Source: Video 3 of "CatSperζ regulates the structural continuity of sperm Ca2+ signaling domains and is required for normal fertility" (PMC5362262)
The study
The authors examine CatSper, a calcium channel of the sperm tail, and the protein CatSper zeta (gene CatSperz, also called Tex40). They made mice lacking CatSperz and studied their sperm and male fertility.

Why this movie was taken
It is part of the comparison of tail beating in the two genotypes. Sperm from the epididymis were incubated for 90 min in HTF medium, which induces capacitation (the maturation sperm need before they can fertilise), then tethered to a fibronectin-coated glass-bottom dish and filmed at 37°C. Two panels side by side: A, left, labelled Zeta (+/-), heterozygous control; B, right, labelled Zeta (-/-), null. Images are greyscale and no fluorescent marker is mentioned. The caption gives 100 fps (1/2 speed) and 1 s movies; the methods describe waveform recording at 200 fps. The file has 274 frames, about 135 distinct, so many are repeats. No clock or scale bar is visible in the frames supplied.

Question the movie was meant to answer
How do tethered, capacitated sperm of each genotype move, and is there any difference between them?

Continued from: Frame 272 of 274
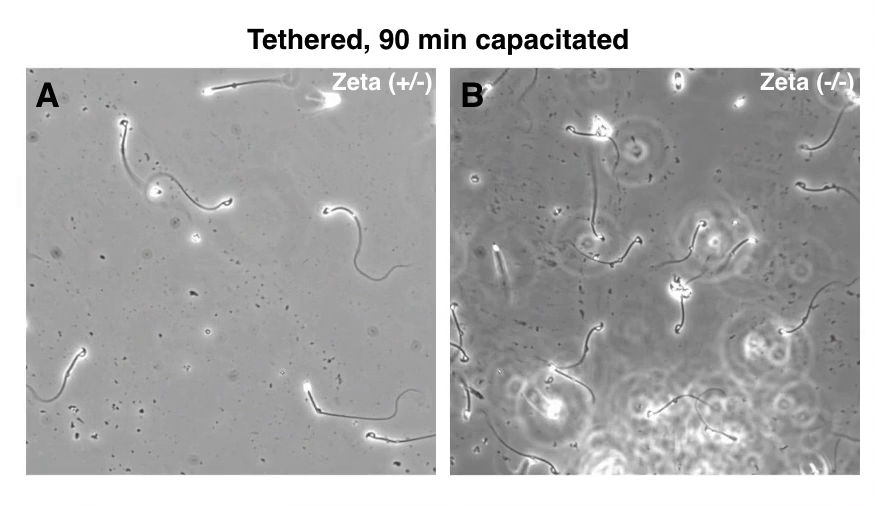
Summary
These tethered mouse sperm turn dynein-driven microtubule sliding into bends that travel down the flagellum. From other work, calcium entering through CatSper in the principal piece during capacitation deepens and skews the beat, producing hyperactivation.

The two genotypes beat one after the other, for 60 frames each. From frame 31 to 91, active control flagella bent along most of their length. Bends formed near the head, reversed about every three frames and moved tipward, so a full cycle took five to six frames, and midpieces curled by 50–75° to each side as cells pivoted on their tethers. Three controls barely moved and one kept a fixed midpiece angle. The null panel was a held image until frame 121.

From frame 121 to 181, null flagella beat too, and one distal tail hooked about every six frames, near the control tempo. Their midpieces, however, mostly kept one curve while swinging slowly about the heads, with sharper bends near or beyond the midpiece–principal piece junction. Afterwards both recordings were held. No clock is shown; if each run is the caption's 1 s, the control beat is about 10 per second.

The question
The movie answers this largely. Sperm of both genotypes beat when tethered, so CatSper zeta is not needed for motility itself. The visible difference is in the proximal flagellum: three active control midpieces reversed their bend about 17–25 times, whereas four traceable null midpieces did so six times at most, and two never did. The null midpiece is not a simple rod, because the cell beside the rounded debris bent it by 50–70°, but held that bend for about fifteen frames (148–162). This fits restricted proximal bending and impaired hyperactivation, and agrees with work describing a stiff proximal flagellum and propeller-driven-rod motion in sperm lacking the zeta-containing subcomplex (PMC9205950). Few cells are comparable, the null field is crowded, some cells tilt out of focus, and several in both panels stay still. Calcium entry was not measured.

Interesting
1. In null sperm the distal tail can cycle at a near-control tempo while the midpiece rarely reverses (compare the hooking edge tail, frames 131–143, with the central cell). The motor's rhythm may be intact while its bend fails to start at the base, through passive stiffness or failed dynein switching. I am moderately confident of the pattern, not its cause. Curvature traced along more flagella would test the pattern; micropipette bending of demembranated, dynein-inhibited sperm would test passive stiffness.

2. Cells of both genotypes turn around their tethers, by roughly 80–140° in controls and 50–180° in nulls, so pivoting alone does not mark the mutant. In tethered human sperm, unequal halves of the beat drive such rotation (PMC5680276); in the null cells, a lasting one-sided bend could do so. I am fairly unsure. Tracking head angle and waveform symmetry together, at higher frame rates, would tell.

3. Several null flagella carry a swelling near the corner at the junction (frame 272), and an active control with a slight thickening there still flexes freely. Retained cytoplasmic droplets could reflect incomplete maturation, but probably do not explain the restriction. Debris could look alike. Membrane staining, blinded droplet counts by genotype, and comparing beats with and without droplets would test this.

